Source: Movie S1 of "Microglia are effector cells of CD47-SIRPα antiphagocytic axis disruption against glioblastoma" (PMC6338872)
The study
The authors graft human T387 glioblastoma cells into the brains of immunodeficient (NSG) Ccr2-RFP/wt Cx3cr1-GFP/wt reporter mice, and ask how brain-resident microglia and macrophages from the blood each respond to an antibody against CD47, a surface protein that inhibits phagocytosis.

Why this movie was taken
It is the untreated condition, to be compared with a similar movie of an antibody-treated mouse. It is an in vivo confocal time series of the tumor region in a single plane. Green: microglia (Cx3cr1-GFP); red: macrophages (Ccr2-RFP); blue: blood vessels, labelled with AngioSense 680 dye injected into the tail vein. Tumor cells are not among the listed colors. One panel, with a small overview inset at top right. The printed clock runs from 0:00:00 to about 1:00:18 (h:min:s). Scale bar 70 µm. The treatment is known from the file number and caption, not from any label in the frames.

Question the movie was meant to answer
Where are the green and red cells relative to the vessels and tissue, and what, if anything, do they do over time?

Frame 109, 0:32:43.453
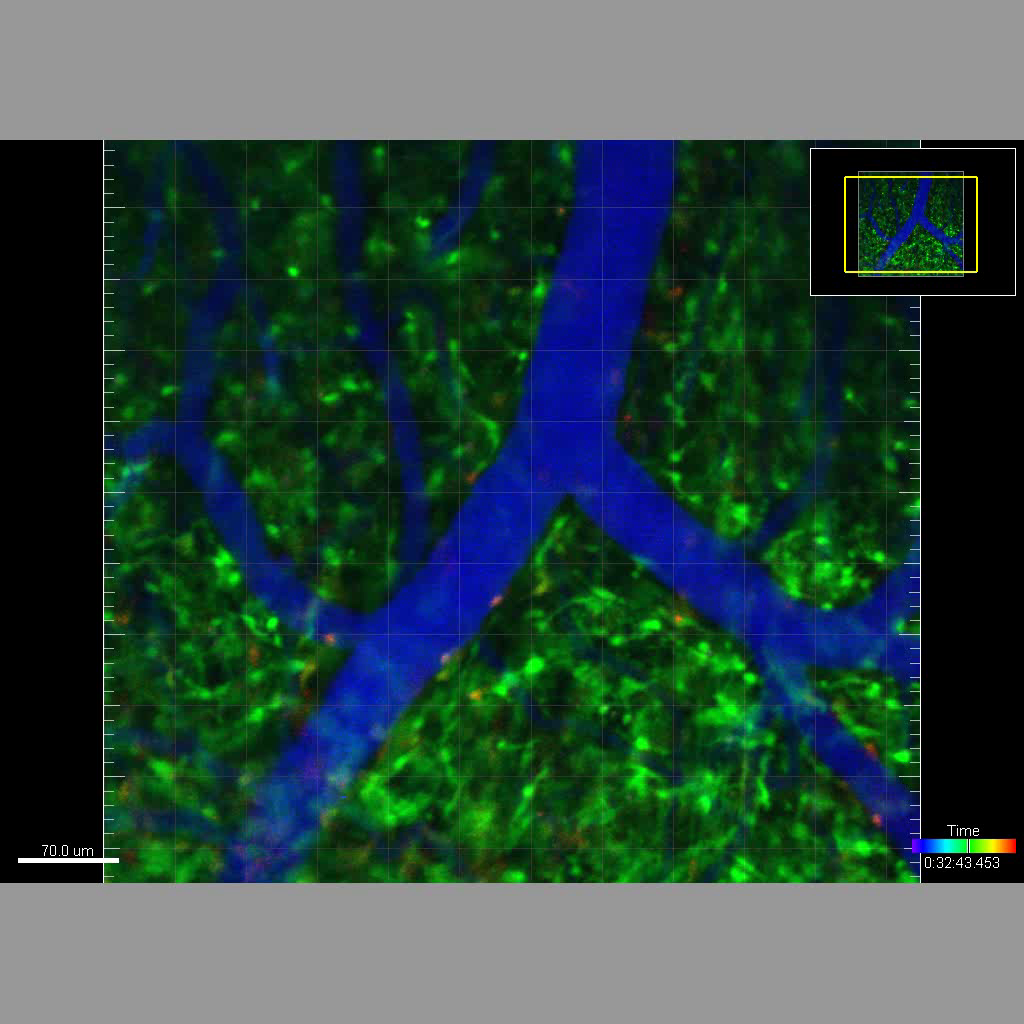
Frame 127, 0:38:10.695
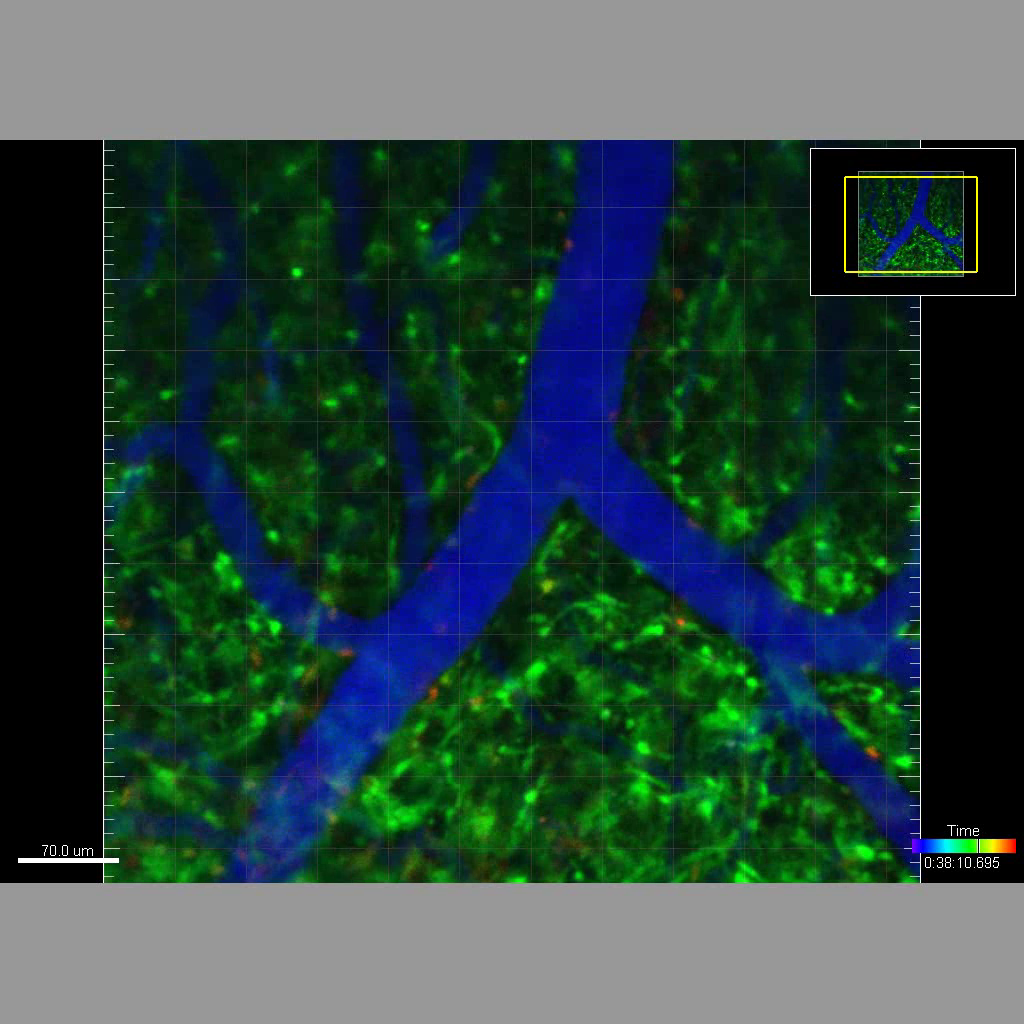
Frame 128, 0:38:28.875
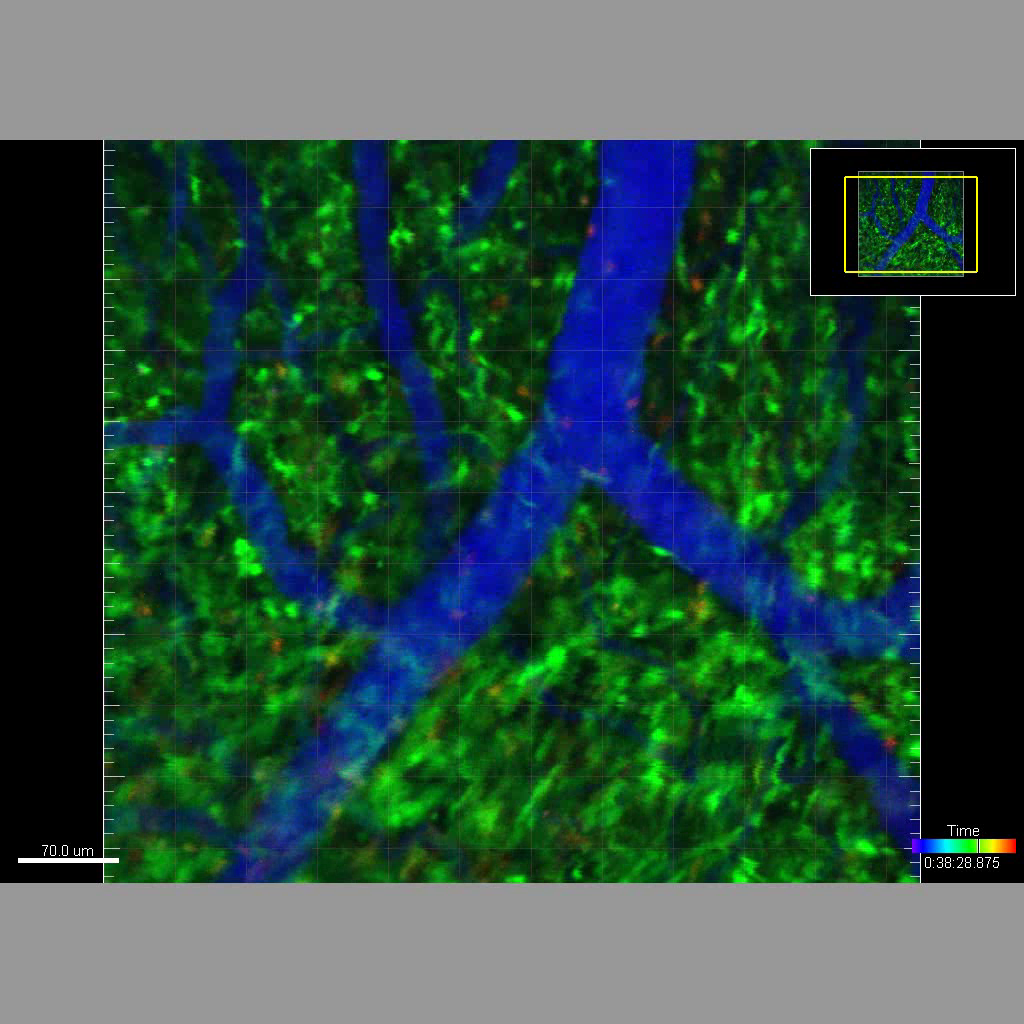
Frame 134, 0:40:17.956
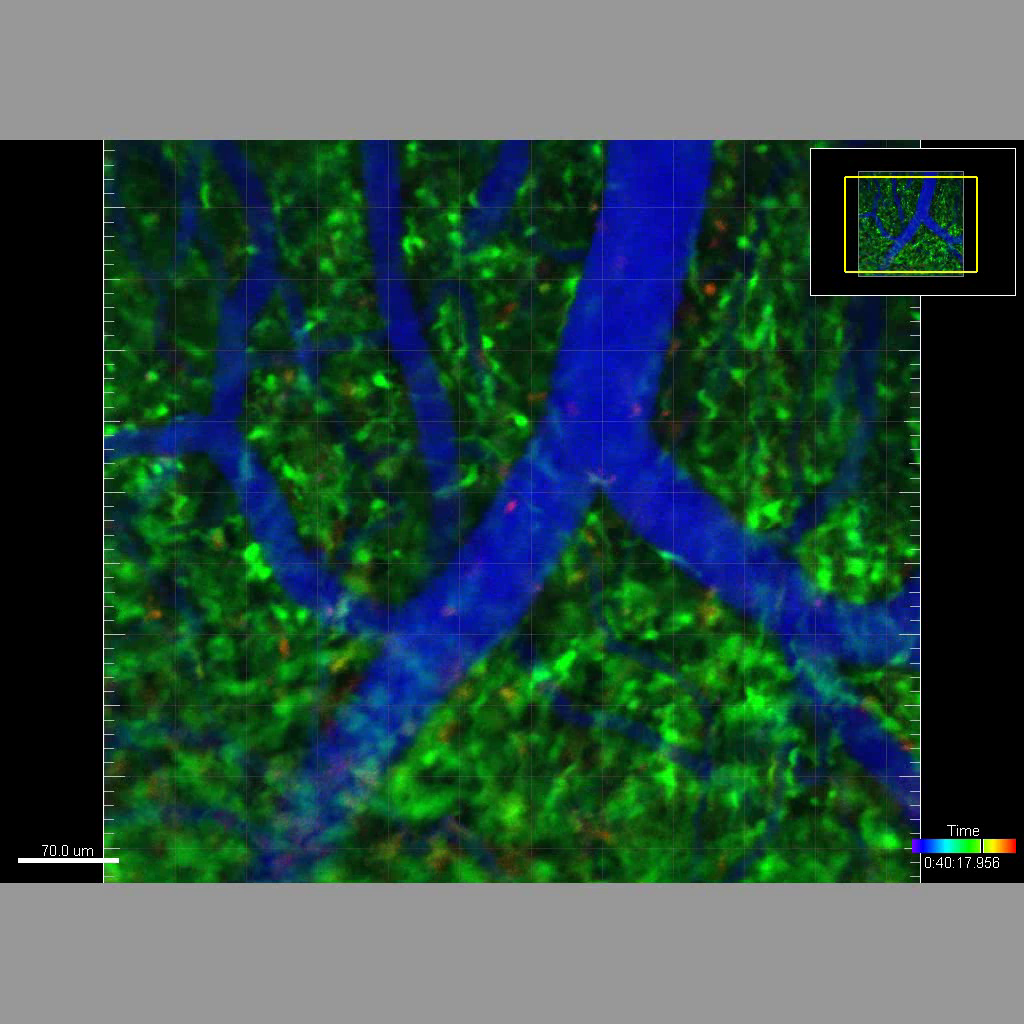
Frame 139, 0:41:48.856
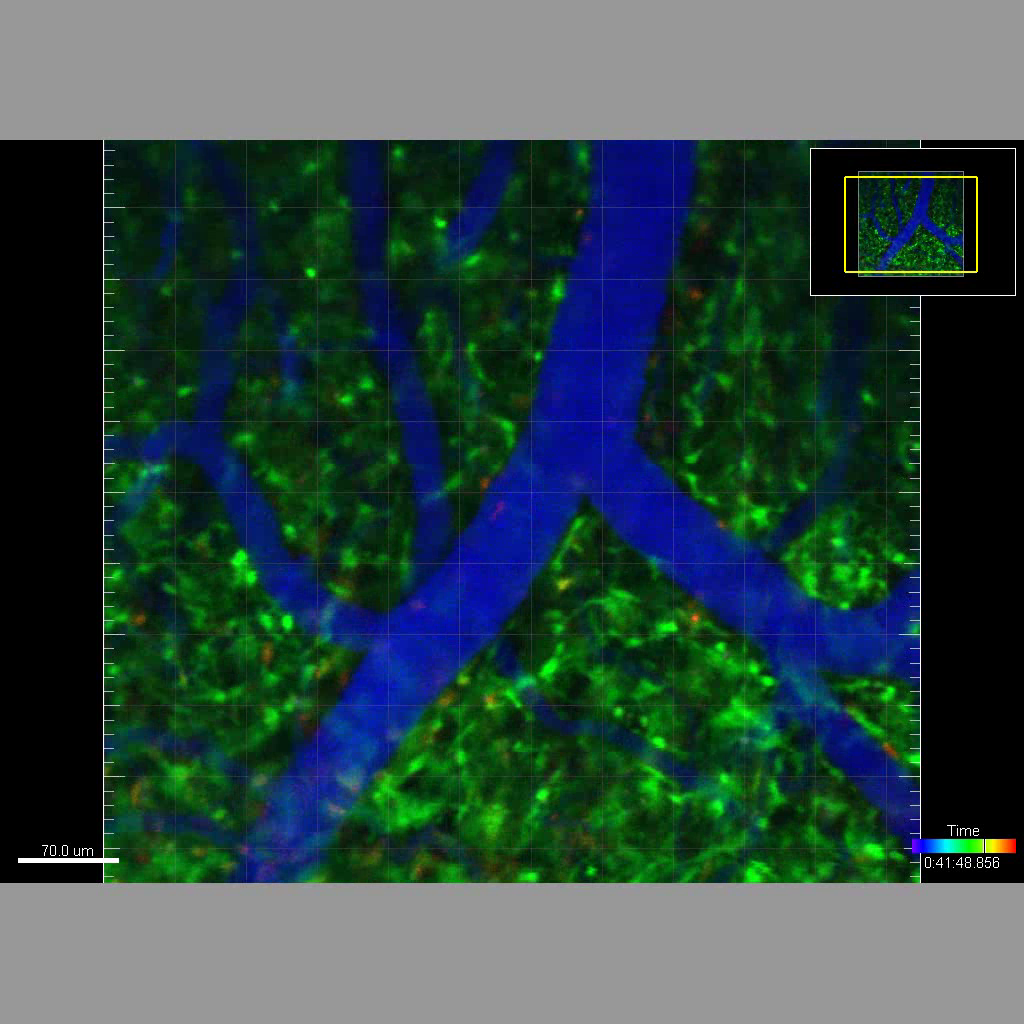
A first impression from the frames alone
RFP-bearing cells come to occupy the outer edge of the tumor-facing wall where crawling cells had been: a possible exit site. Seen: Ccr2-RFP cells cross the left limb to this wall by frame 109. By frames 126-127 an RFP-bearing cell lies at the margin slightly farther from the fork. From about frames 143-148 to the end, two orange (RFP plus GFP) cells sit close together at or just beyond the AngioSense edge and hardly move. Early frames show only one clear mixed-signal cell near here. One crawler lost at this wall was never accounted for. Inference: one cell may have crossed and stopped outside, or the depth change at frame 128 may simply have exposed a cell already there. This is the best extravasation candidate in the movie, and the summary does not follow it up.

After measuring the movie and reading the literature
Red cell arrived along outside, not through wall
In an untreated mouse glioblastoma, a red immune cell that seemed to have squeezed out through a vessel wall was most likely already outside and crept along the vessel to that spot, while the suspected wall-crawler inside the vessel moved off the other way.

The proposed exit was not confirmed, and no exit from the blood was seen for this cell. The tests that would settle it, a z-stack and labelled endothelium or basement membrane, cannot be run on a single-plane movie. One measurement goes against my reading: for three frames (112-114) the cell overlaps the faint edge of the dye.

The first reader suggested that a red (Ccr2-RFP) cell crossed the tumor-facing wall after frame 109, because crawling cells were there and red cells later sat just outside. The endpoint is real; the route is probably different. I registered all 200 frames and straightened the wall, so each red object has a position along it and a signed distance from the dye edge. The one cell that later parks outside is about 10 um outside the dye at frame 84, before the crawlers touch the wall. It hesitates, then covers about 62 um in 7.3 min. Forward and backward tracking with a free far end agree in 6 of 6 settings. It is outside the half-maximum dye edge in 20 of 20 measured frames, with dye near tissue background in 17 of 20. With a stricter edge it is outside in 15 of 18, and up to 3.5 um inside the dye shoulder at frames 112-114. An identity change there is possible, but the adherent neighbour inside the vessel stays equally bright throughout.

The crawler is a different cell. Both are visible in 10 of 10 compared frames; at frame 122 they are 54 um apart, and the crawler is heading back toward the fork. The plane jump at frame 128 is genuine but later. The two mixed-colour neighbours were present from frame 1, and the new cell keeps shuttling after arrival.

A second red cell moves along the outside of the opposite wall in the opposite direction, 46 um net over frames 90-200. That speaks against drift, but it is two cells in one mouse. Of the other two wall segments, one showed no clear mover and one could not be tracked. S2 is too crowded and S5 has no vessel label. An earlier crawler that faded at the edge by frame 27 remains unexplained.

The paper uses S1 only as the low-recruitment comparison and mentions extravasation only for S2. Crawling on the outer vessel surface is known for T cells in EAE and neutrophils in muscle venules; macrophages settling around vessels is known in tumors. Only the setting is new. The useful point is a caution: in this case, a red cell beside a wall did not show where it crossed.

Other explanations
(a) A frame-109 crawler crossed here (first reader): about 3%. It and B are visible together 54 um apart and move toward each other's side along the wall, the crawler at or inside the edge.
(b) Identity change at frames 112-114: a different cell emerges at s about 150 while B fades: about 8-10%. For: B is dim and in the dye shoulder for three frames. Against: the ridge is unbroken, and the adherent luminal cell at s about 148 keeps the same brightness (43-53 before, during and after), so that neighbour did not leave.
(c) The frame-128 plane jump exposed a cell already there: rejected for B's arrival, which is earlier; it may explain the diffuse red smear at frames 128-138.
(d) Drift or registration: rejected. Edge jitter 0.6 px against 92 px net travel; the yellow and orange neighbours move no more than about 10 px along the wall.
(e) The early crawler (frames 3-27) left the vessel: about 10-15%, cannot be excluded. It fades within blur of the edge, over the yellow cell; no new outside cell appears at s=195-227 in frames 31-118. It is a different event from the one claimed.

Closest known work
Nearest: PMC5116921 (opened, passages), a review of live imaging in EAE: T cells crawl inside leptomeningeal vessels, then after extravasation scan the abluminal vascular surface and meet phagocytes. Same: crawling on the outer surface of CNS vessels. Differs: T cells, EAE, exit seen. What is left as new: only the setting (Ccr2-RFP+ cells, glioblastoma graft), on two cells.
PMC9672103 (opened, passages): neutrophils crawl abluminally about 20 min in cremaster venules, with wall layers labelled.
PMC5946803 (opened, passages): CCR2-recruited motile macrophages become sessile perivascular ones in breast tumors; movement toward vessels.
PMC5709745 (opened, passages): glioma macrophages relocate to perivascular clusters; no single-cell tracks in the passages read.
PMC4558137 (opened, passages): inflammatory monocytes accumulate perivascularly in mouse GBM.
PMC5332504 (opened, passages): luminal crawling of Cx3cr1-GFP monocytes in EAE, like the luminal crawlers here.

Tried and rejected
Exit by the frame-109 crawlers; exposure by the frame-128 jump; drift. A greedy peak tracker jumped to a second dim object at d about 20 px in frames 105-111; replaced by a shortest-path ridge, then rerun with a free end in both directions and two inner limits. Trunk-wall tracking jumped between objects, including into the lumen at frames 120-125, and is not used. S2 kymographs uninformative. First script failed on an import.

